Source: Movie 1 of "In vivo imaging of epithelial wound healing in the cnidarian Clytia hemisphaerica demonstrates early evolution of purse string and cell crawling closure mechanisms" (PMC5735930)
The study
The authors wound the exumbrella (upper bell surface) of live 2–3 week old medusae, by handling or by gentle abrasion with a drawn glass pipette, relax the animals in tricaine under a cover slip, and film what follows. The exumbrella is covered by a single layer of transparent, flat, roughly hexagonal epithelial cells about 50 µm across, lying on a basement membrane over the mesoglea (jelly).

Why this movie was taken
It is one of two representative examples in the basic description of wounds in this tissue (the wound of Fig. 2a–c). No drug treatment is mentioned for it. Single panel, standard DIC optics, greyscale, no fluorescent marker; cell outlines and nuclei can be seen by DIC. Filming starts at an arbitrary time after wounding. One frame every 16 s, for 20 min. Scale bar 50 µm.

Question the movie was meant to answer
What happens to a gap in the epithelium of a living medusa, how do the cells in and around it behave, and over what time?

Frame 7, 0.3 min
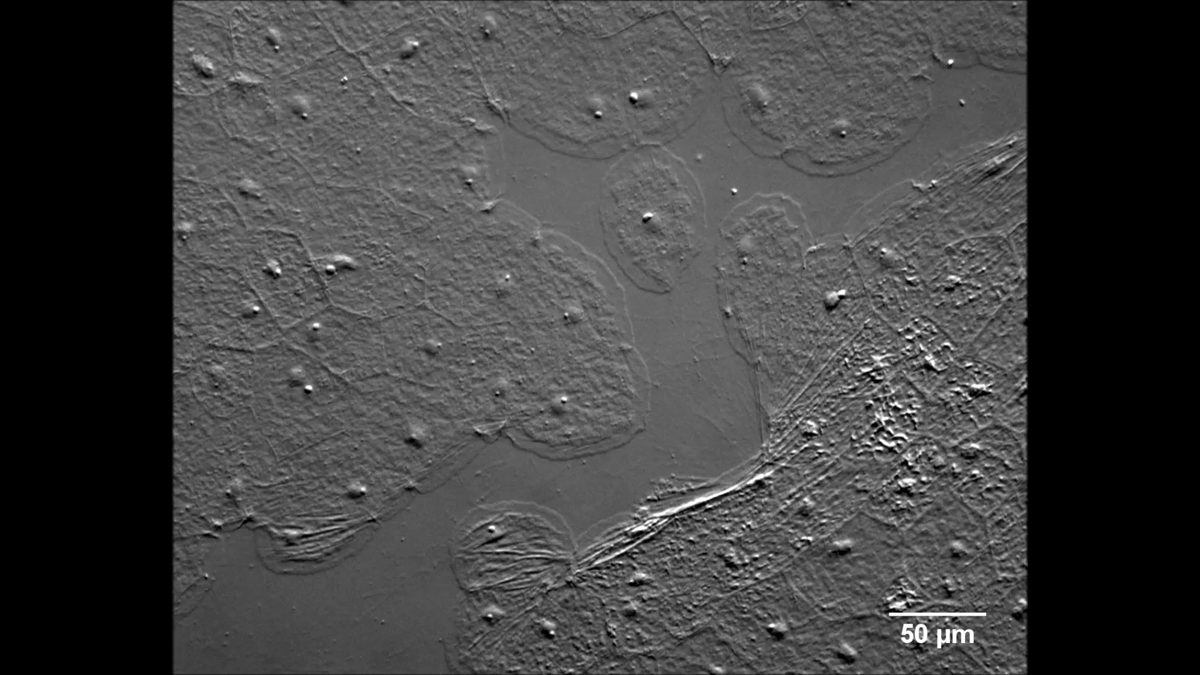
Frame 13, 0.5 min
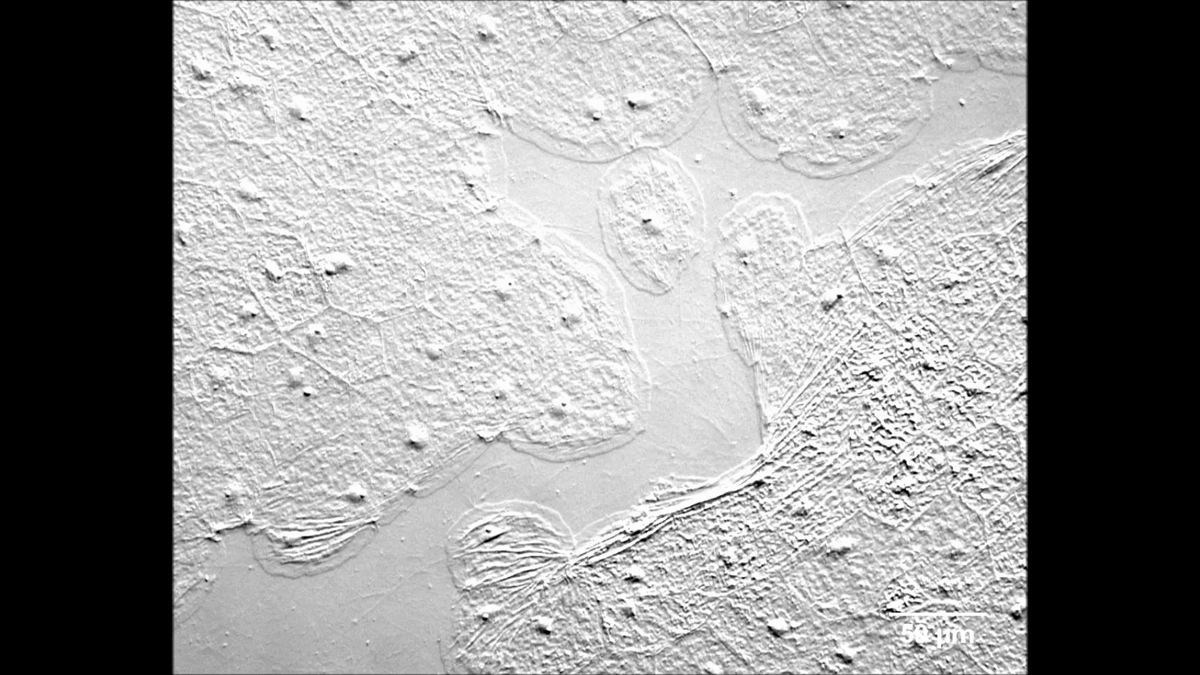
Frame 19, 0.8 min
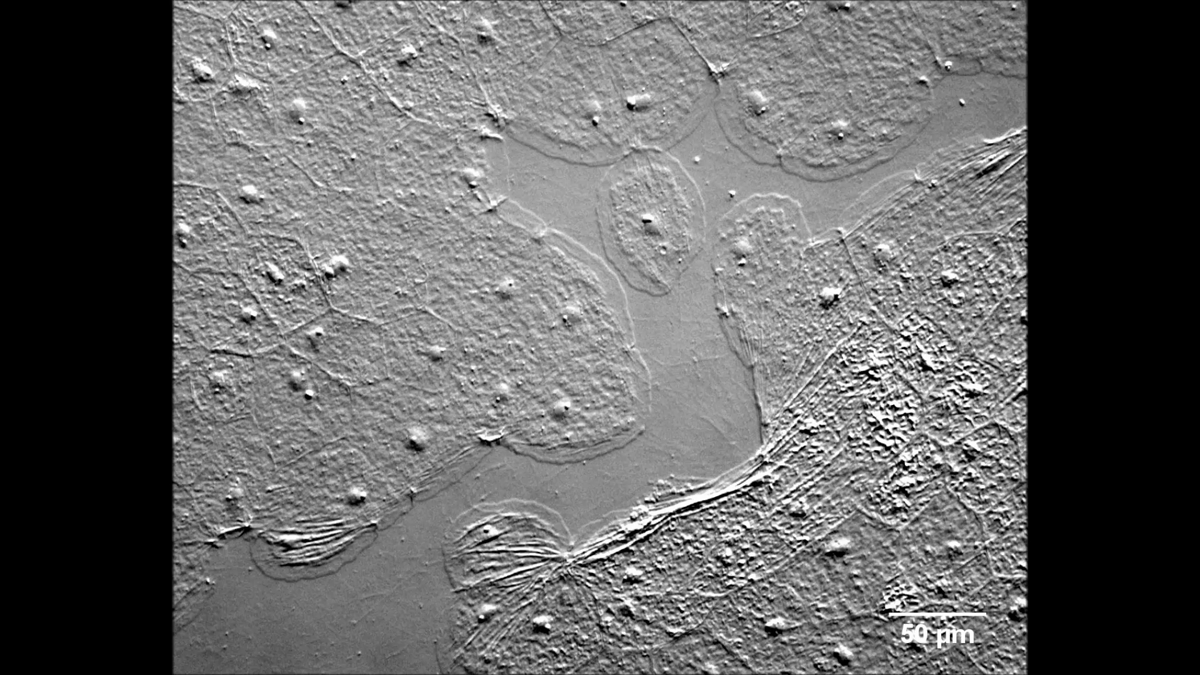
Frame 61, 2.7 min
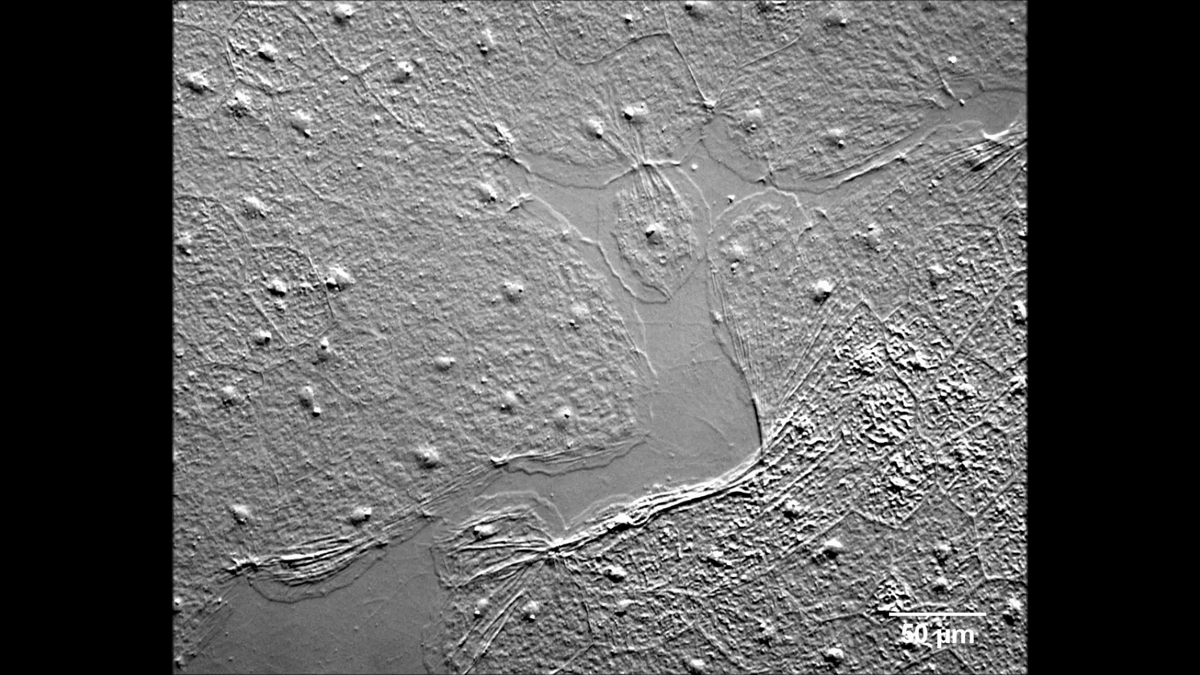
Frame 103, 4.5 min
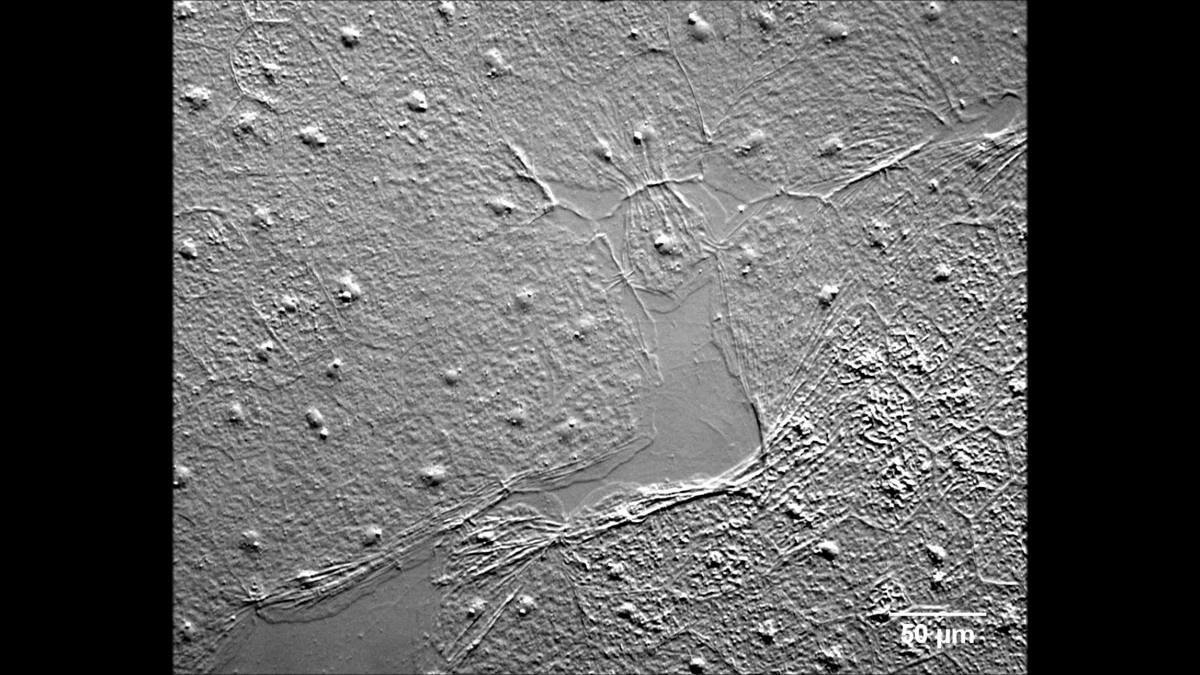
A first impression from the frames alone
A crease forms during filming, stays fixed while tissue moves past, and gathers a fan of lines: possibly a traction wrinkle in the matrix. Seen: at 0.0-0.3 min this edge is only a thin line. By about 1.1-1.7 min it is a thick, dark, straight line, so it is probably not just an original wound feature. It then stays almost in place for the rest of the movie. From about 2.7 min fine lines fan from its upper end into the right-hand lobe. Later the line seems to cross the bright strand bundle at the corner instead of ending at the epithelial edge. The last smooth wedge lies beside it. Established: crawling cells can wrinkle a soft substrate when they pull on it. Inference: cells on two sides may have buckled the basement membrane or surface mesoglea, and the fold then acts as an anchor or obstacle where closure is slowest. The notes treat the crease as a given anchor; its early appearance suggests that the cells made it. Focus also changed in the first minute, which is the main weakness.

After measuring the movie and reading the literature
Nearly fixed dark line at wound corner
At one corner of one healing jellyfish skin wound, a line along the cell edge roughly doubles in darkness over about two minutes and then stays nearly still for some ten minutes while the cell sheet creeps on; whether it is a fold in the matrix, a tear that catches the cells, or only a thickened cell edge could not be decided.

No test available here can say whether this line is matrix or cell: the movie is plain DIC without depth or label. What can be said concerns one line in one wound.

A gap in jellyfish skin closes as sheets of flat cells crawl over bare basement membrane. At the right-hand corner a dark line lies along the cell edge, and the last bare wedge stays beside it. The first reader proposed a wrinkle made by cell traction.

The deepening is real from 0.8 min on. At similar sharpness, 5 of 5 later images are darker than both early ones, by 1.8-2.1 times against frame 19, while a scratch on the bare matrix gains 14% by 2.1 min. Before that, display gain jumps and most of the apparent change is unsafe. The deepening does not last everywhere: the middle of the line is back to its frame-19 level by 6.4 min, then rises again. Focus also affects it.

Whether a separate line exists in the first frame is unresolved. Something thin is there, but it lies on the free edge and is no darker than ordinary cell texture.

The line is nearly fixed for about 12 min. All 10 tracked tissue patches move left by 17-28 pixels by frame 271; the line moves 5. Early on, two lobe patches moved as little as the line. Later the line drifts left by several pixels. The lobe edge slides off its upper end at about 2 min and the line stays behind. Crowding of tissue against it, the fan, and the passage under the strand bundle are visible but were not firmly measured.

My best guess, at 45%, is an edge caught on a tear lip, slit or scratch. The paper reports that crawling stops at such tears and the edge becomes contractile, and its torn-membrane movie shows a faint edge becoming a dark rim. That is 1 of 2 tear movies opened, measured once, on a stretch of edge that was not held constant. Against it, no tear can be seen in this wound. A cell-made matrix fold (25%) and a thickened cell edge alone (22%) remain open.

No other opened movie (0 of 5) shows a fixed dark line that a sheet slides past. The paper's Fig. 2b,c shows the corner without comment. The nearest opened paper is the source itself; what is left is a single unexplained example. A z-stack with labelled laminin or collagen IV, with beads on the matrix, would decide.

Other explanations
1. Cell-made wrinkle or fold of the basement membrane (about 25%). For: deepening at matched focus, near-fixed position to 12 min, line left behind by the lobe, apparent extension under the bundle. Against: only one line; middle part returns to its frame-19 darkness by 6.4 min; nearest scratch does not move measurably to frame 121. That last point is weak, since one scratch was trackable and two methods disagree later. Traction itself was never measured.
2. Thickened or folded epithelial edge with no matrix involvement (about 22%, raised). For: the line coincides with the free edge for the first 2 min, so the frame-1 line may be just that edge; the fall and rise in contrast suits a living edge. Against: it remains where the lobe edge has moved off and moves less than all 10 tissue patches by frame 271.
3. Focus or gain alone (about 8%). For: gain jumps to frame 19; darkness tends to rise as cells blur. Against: matched images and the +14% scratch control. A linear focus-and-time model fitted to later frames expects 92 at frame 19 for the middle part and 118 for the upper; observed 44 and 60, consistent with growth, though this is extrapolation.

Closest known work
Nearest opened: PMC5735930 (source). Same: an edge that stops crawling and forms a rim at a basement membrane tear. Left as new: a line in a wound with no named tear, deepening over about 2 min, nearly fixed to 12 min while tissue moves; one event, cause unknown.
PMC13329811 (opened, keyword passages only): basement membrane exposure directs lamellipodia, contraction and migration in Clytia; no matrix wrinkle or crease in what was returned.
PMC10620158 (opened, keyword passages only): ATP and actin at Clytia wound edges; no matrix wrinkle in what was returned.
PMC9915997 (not opened, abstract opening only): basement membrane surface wrinkles from stromal cell tension, other tissue, not a wound.
PMC9010416 (not opened, abstract opening only): cell contraction wrinkles an artificial substrate.

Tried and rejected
A check gave no output and was rerun as a check. A frame-1 precursor separate from the cell edge was claimed at first and withdrawn: it is inside the epithelial-texture range and lies on the cell edge. Early extension below the bundle was downgraded (3 of 5 frames). Tissue crowding was downgraded to by-eye. Scratch positions after about 11 min (correlation near or below 0.5, later shifts to -10 px) were not used. Bare patches at (700,420) and (700,455) gave early shifts (2,3) and (-1,0) and late shifts (-11,1) and (-4,-12); lamellipodia enter and they lack texture. The patch at (1050,550) was probably fixed overlay (correlation 0.9999, zero x shift). Five movies was the limit, so movies 3, 6, S1 and S2 were not examined. Six searches found no paper on cell-made matrix wrinkles in medusa wounds; that is not proof of absence.

